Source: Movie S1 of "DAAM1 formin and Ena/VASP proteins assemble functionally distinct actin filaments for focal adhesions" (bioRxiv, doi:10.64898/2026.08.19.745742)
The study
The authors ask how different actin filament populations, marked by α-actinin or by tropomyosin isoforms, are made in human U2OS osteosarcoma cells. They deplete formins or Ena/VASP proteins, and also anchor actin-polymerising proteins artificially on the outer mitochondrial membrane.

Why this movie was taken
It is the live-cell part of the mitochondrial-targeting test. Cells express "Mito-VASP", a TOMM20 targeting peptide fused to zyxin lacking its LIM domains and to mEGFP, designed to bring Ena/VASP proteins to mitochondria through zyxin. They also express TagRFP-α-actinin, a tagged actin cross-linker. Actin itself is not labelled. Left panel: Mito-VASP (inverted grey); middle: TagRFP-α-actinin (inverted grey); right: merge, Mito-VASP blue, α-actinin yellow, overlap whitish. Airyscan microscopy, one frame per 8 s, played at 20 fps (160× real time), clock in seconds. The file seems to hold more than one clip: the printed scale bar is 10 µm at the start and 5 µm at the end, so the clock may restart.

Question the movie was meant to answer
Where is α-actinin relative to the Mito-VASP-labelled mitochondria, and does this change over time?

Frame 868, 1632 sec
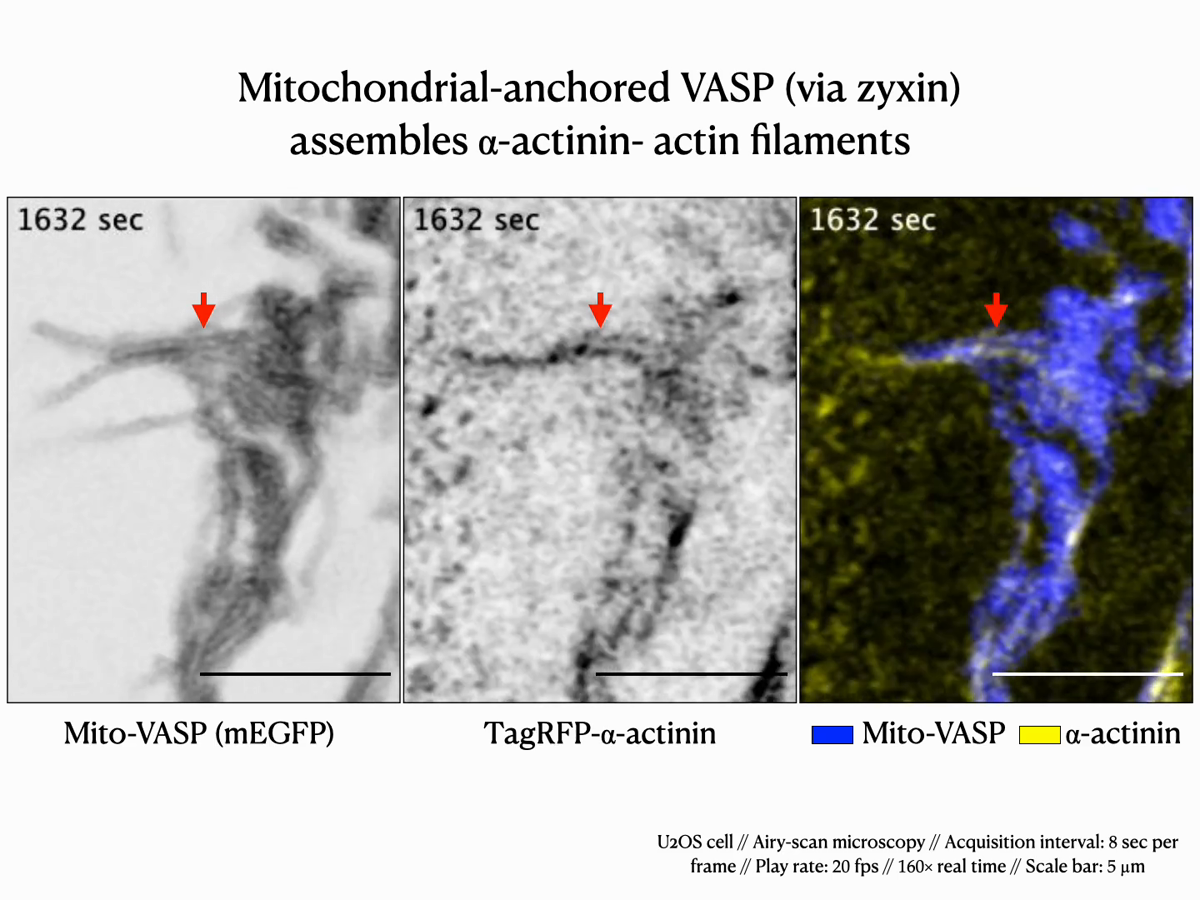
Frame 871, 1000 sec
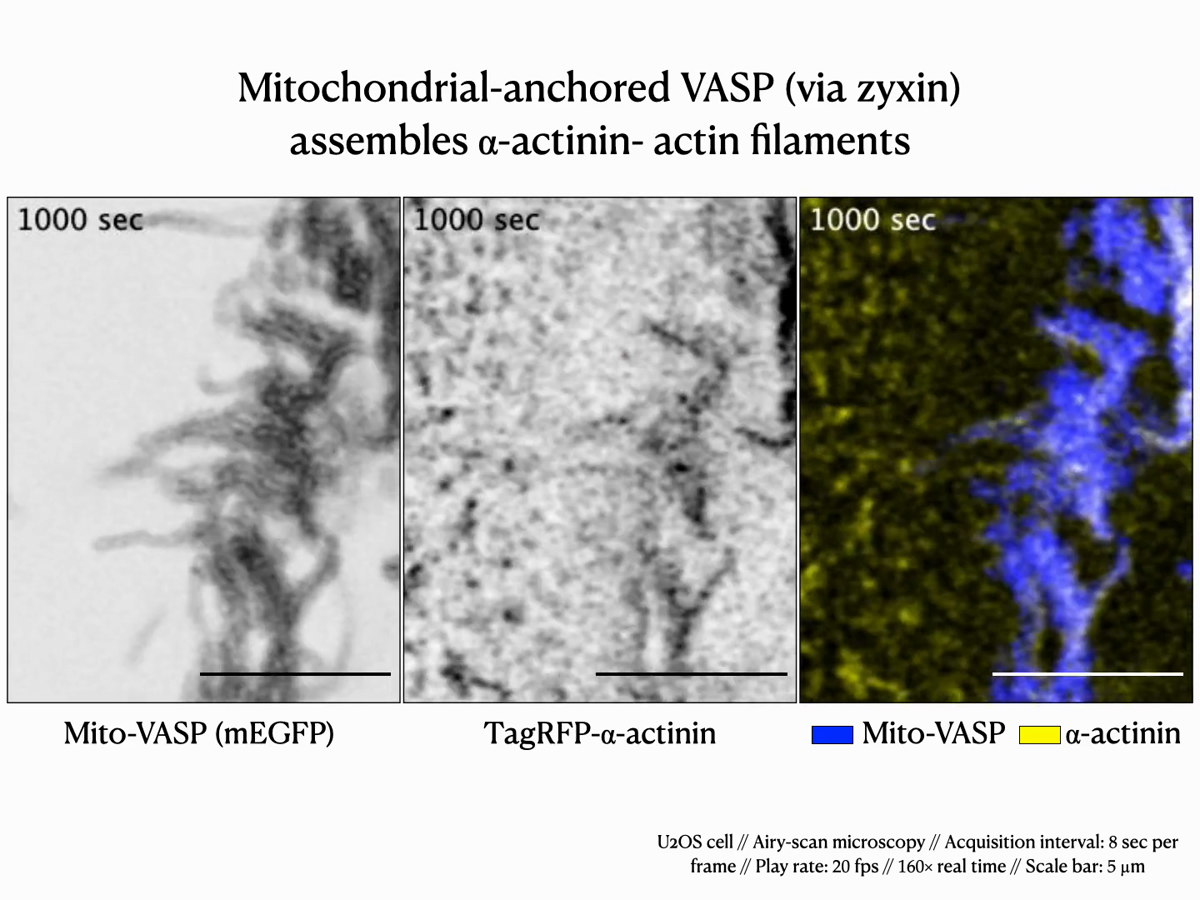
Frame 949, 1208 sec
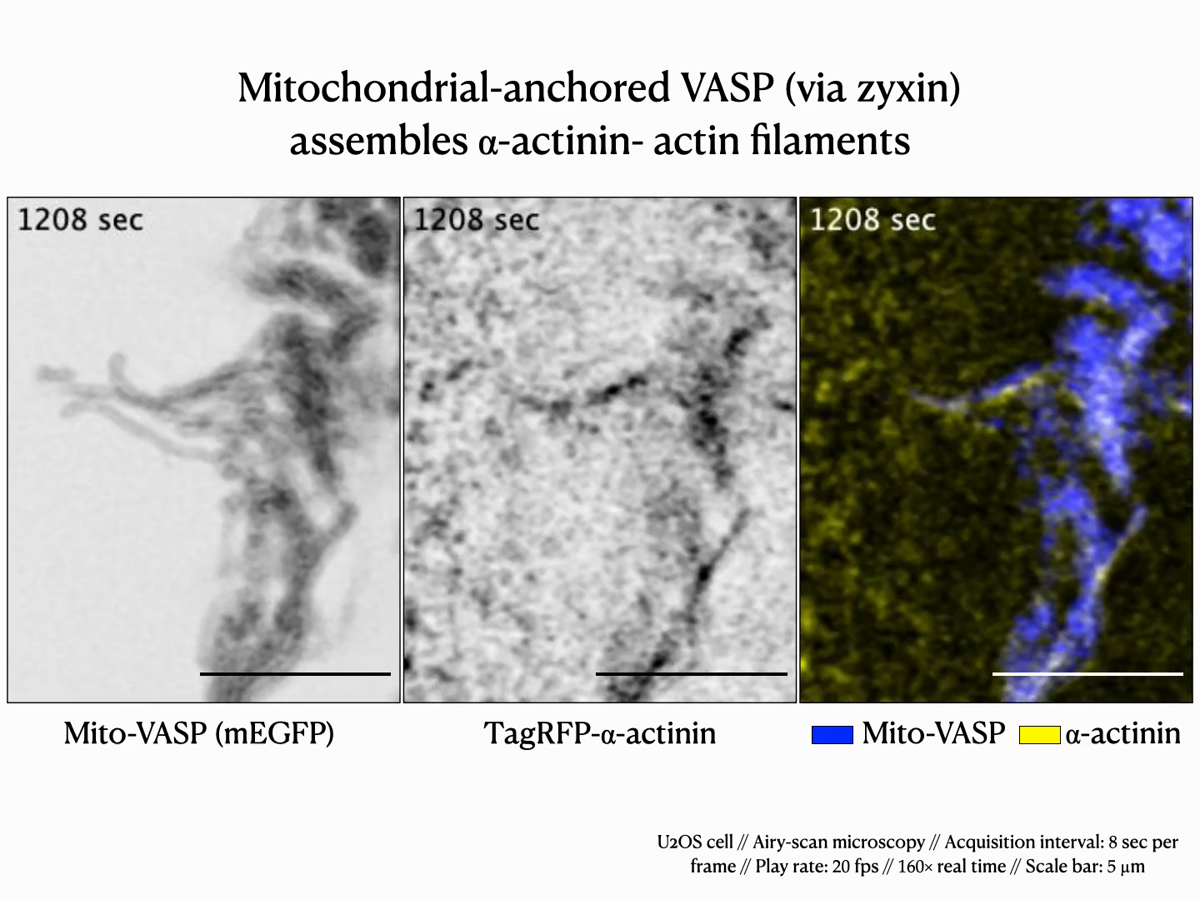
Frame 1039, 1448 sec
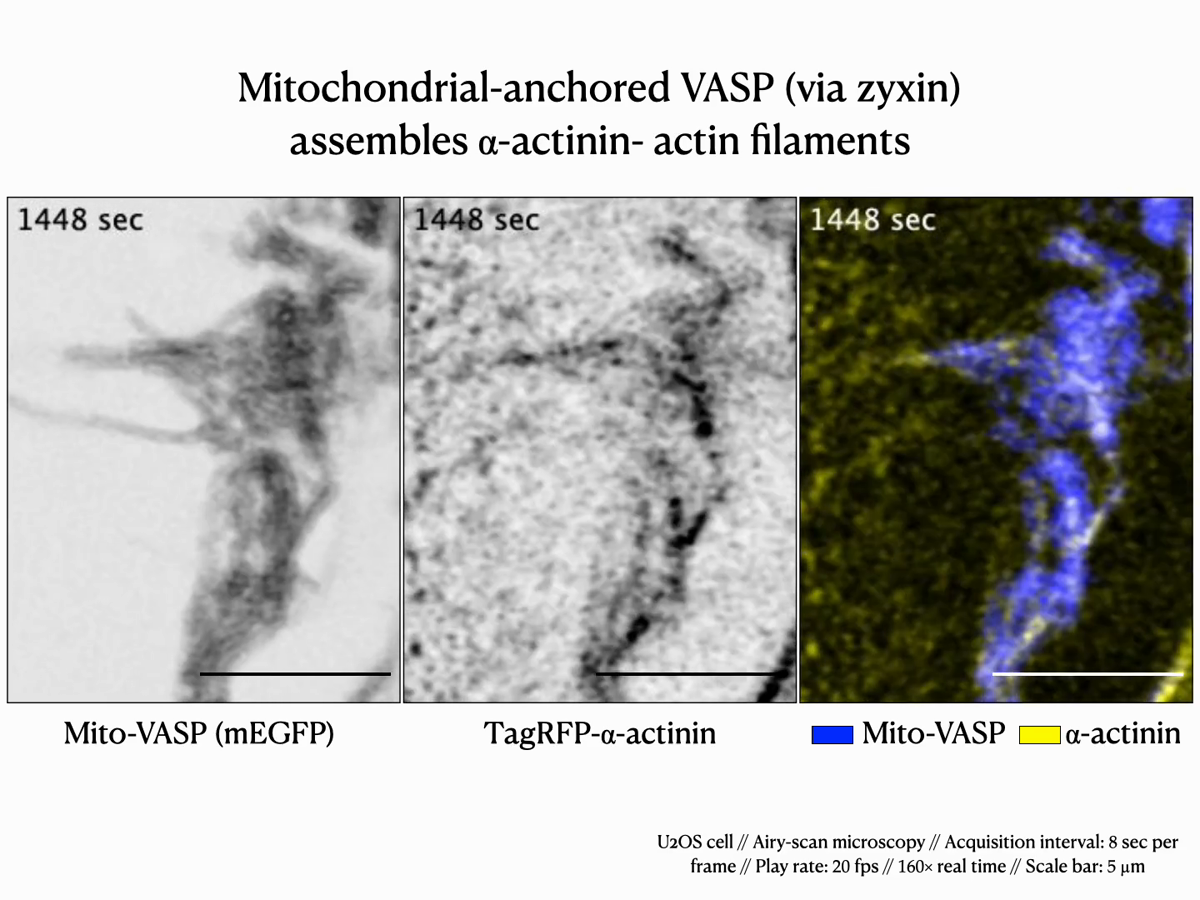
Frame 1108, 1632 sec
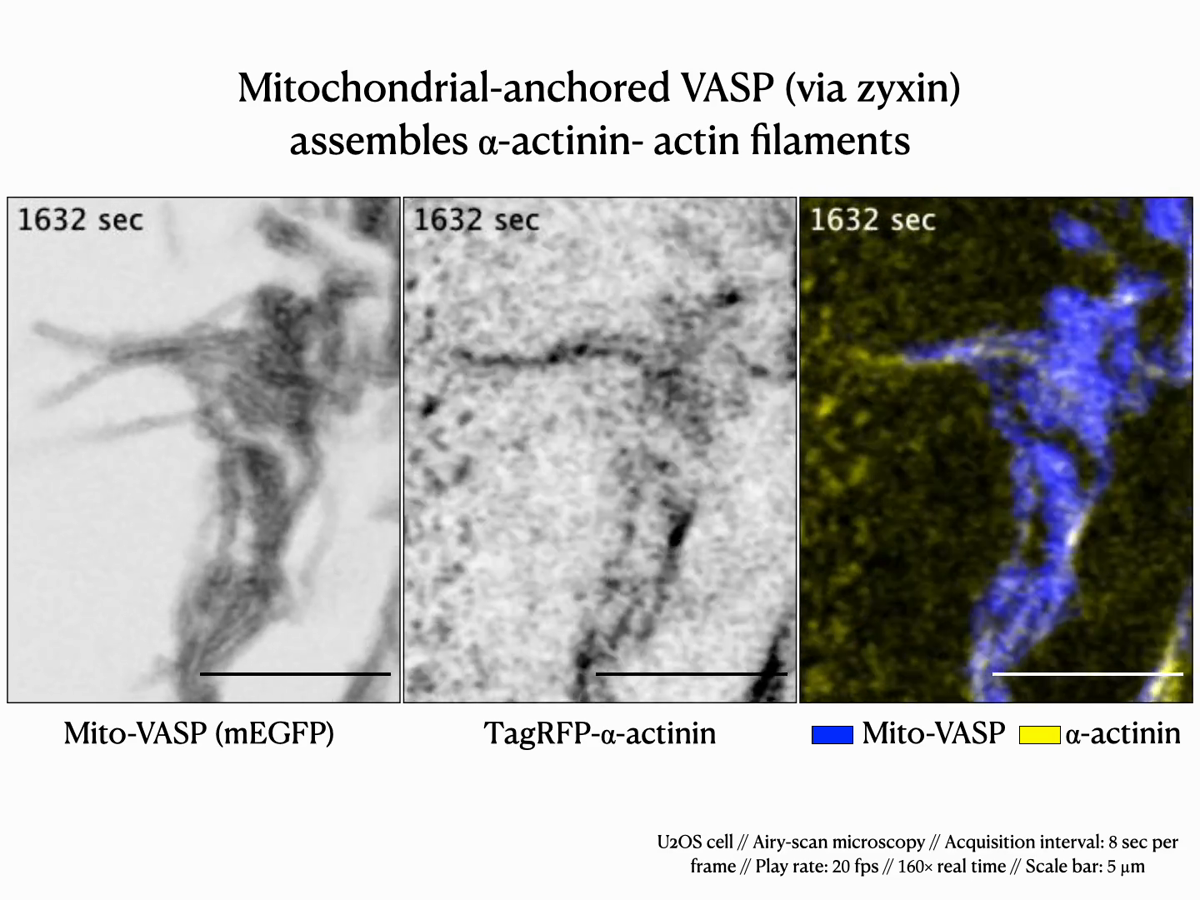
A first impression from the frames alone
The dense part of the α-actinin strand shifts from the outer vertex toward the mitochondrial cluster. At 1424 s the strand's densest point is at the outer narrowing of the taper, well beyond the arrow. At 1512 and 1552 s the dense segment lies closer to the cluster, and at 1592 s it is compact and almost under the fixed arrow while the outer part is thin. A rough reading is 1–2 µm in under 3 minutes, slow enough for filament flow. Filaments could be carried inward, as in a small retrograde flow, by myosin II or by barbed-end growth at the tips. Alternatively, α-actinin could be lost outside and gained inside without transport. The notes mention the inward shift but do not treat it as possible directed flow.

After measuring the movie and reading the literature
Actin cross-linker drifts inward with cell's general flow
In one strand of one cell, two spots of the actin cross-linker α-actinin slid inward along mitochondrial tubules at about 0.5 µm per minute while the tubule pattern did not; the cell's ordinary α-actinin spots nearby also slide inward, somewhat more slowly, and the dense patch close to the mitochondria mostly brightens in place.

What cannot be tested comes first: actin and myosin are unlabelled, there is no inhibitor, and there is one cell with one strand. The paper's other two movies cannot help. Cause and mechanism are therefore untested.

The strand lies along mitochondrial tubules that splay sideways from the middle cluster. Repeated frames, drift and saturation do not produce the result.

The observation is half right. The α-actinin centroid moved toward the cluster between 1424 and 1592 s, but by about 0.6 µm, not 1-2 µm. At 1424 s the grey panel already has its peak near the cluster, slightly above the outer spot. The centroid fell back after 1616 s.

Two processes are mixed. On the outer half, two tracked spots slide inward at 7-9 nm/s, about 0.5 µm/min. Space-time correlation agrees in 4 of 4 overlapping sub-windows, exceeds a time-shuffled null, and recovers injected moving spots. The Mito-VASP pattern drifts the other way. Shorter segments are contradictory, and the innermost of three 2D windows is not inward. Meanwhile the dense inner patch brightens about 1.7-fold while Mito-VASP hardly changes; its inner edge is fixed. So the shift combines sliding with growth in place.

Is the sliding special to mitochondria? Probably not. α-Actinin off the strand also drifts inward in 5 of 5 parallel strips, at 3-6 nm/s, and the peripheral cortex flows inward and along the cell. Against this, the strand, at 8 nm/s on the same measure, is faster than every strip. The strip 1.5 µm below is inconsistent in sub-windows, and a 2D window below shows no inward component. Against an organelle-built flow, α-actinin moves with Mito-VASP in 8 of 9 windows on the cell's other mitochondrial regions. I favour general lamellar flow carrying α-actinin along and into the strand, at 0.6, with flow made on the mitochondria at 0.2.

In the passages and figures examined, the source paper uses this movie only for α-actinin enrichment and bundle assembly. Rearward α-actinin flow in U2OS cells, with diagonal kymograph stripes and slow cables, is already described (PMC3978067), as is merging of α-actinin foci during centripetal flow (PMC4714978). What is left as new is one strand in which spots slide opposite to the Mito-VASP pattern.

The deciding experiment is strand against adjacent cortical speed in several Mito-VASP cells with labelled actin, before and after acute myosin II inhibition. Strand flow that persists when the cortex stops would support the treadmill reading, which I put at 0.15.

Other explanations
(a) Flow generated on the mitochondria (VASP barbed-end growth at tips, or local myosin II): about 0.2. For: strand nominally faster than 5 of 5 strips, and opposite to Mito-VASP. Against: same direction as the cortex; two tracked streaks only; 8 of 9 windows on other mitochondrial regions show α-actinin moving with Mito-VASP. Untested: actin and myosin are unlabelled.
(b) Loss outside and gain inside without transport: about 0.15 as the whole account. For: the inner patch brightens with a fixed inner edge and the innermost 2D window is not inward. Against: inclined streaks and shuffled-time null.
(c) The peak moves only with the tubule: about 0.02. Mito-VASP goes outward or its centroid is flat.
(d) Display, duplicate-frame or drift artefact: about 0.03 for the streaks. The reader's outer peak at 1424 s may be partly a merge effect (inference: yellow shows best where blue is thin); the grey panel has an equal or stronger inner peak.

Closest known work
Nearest: PMC3978067 (passages read): U2-OS cells with GFP/mCh-α-actinin; rearward flow in lamellipodium and lamella, diagonal α-actinin stripes in kymographs, α-actinin cables flowing slowly rearward. Same: inward flow of α-actinin. Differs: no mitochondrial VASP; no numerical speed was extracted.
PMC4714978 (passages read): U2OS transverse arcs flow centripetally and α-actinin foci coalesce; dorsal stress fibres elongate at ~0.25 µm/min. Differs: no mitochondria, and that rate is a different quantity from our ~0.5 µm/min.
PMC11118565 (title/abstract only): zyxin coordinates nucleation and crosslinking in stress-fibre repair; not flow on mitochondria.
PMC2063839 was not available.
Left as new: only that α-actinin spots can slide along VASP-coated tubules opposite to the Mito-VASP pattern, in one strand. No paper on this appeared in ten searches of an open collection.

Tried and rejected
Per-frame ridge tracing without smoothing gave noisy peaks and jumped to neighbouring spots beyond the tubule tip; replaced by time-median paths. Peak position alone was rejected because it switches between two patches. Correlation limited to the inner 3.6-5 µm segment is unreliable: at the scan edge or close to its mirror. Sub-windows of about 130 s are ambiguous or contradictory (listed under observation). Windows in checks reaching below the image panel are not used. Two wide-clip runs used a wrong scale bar and were redone at 22.5 px/µm. Two scripts failed in part (a check memory; the end of) and were rerun.

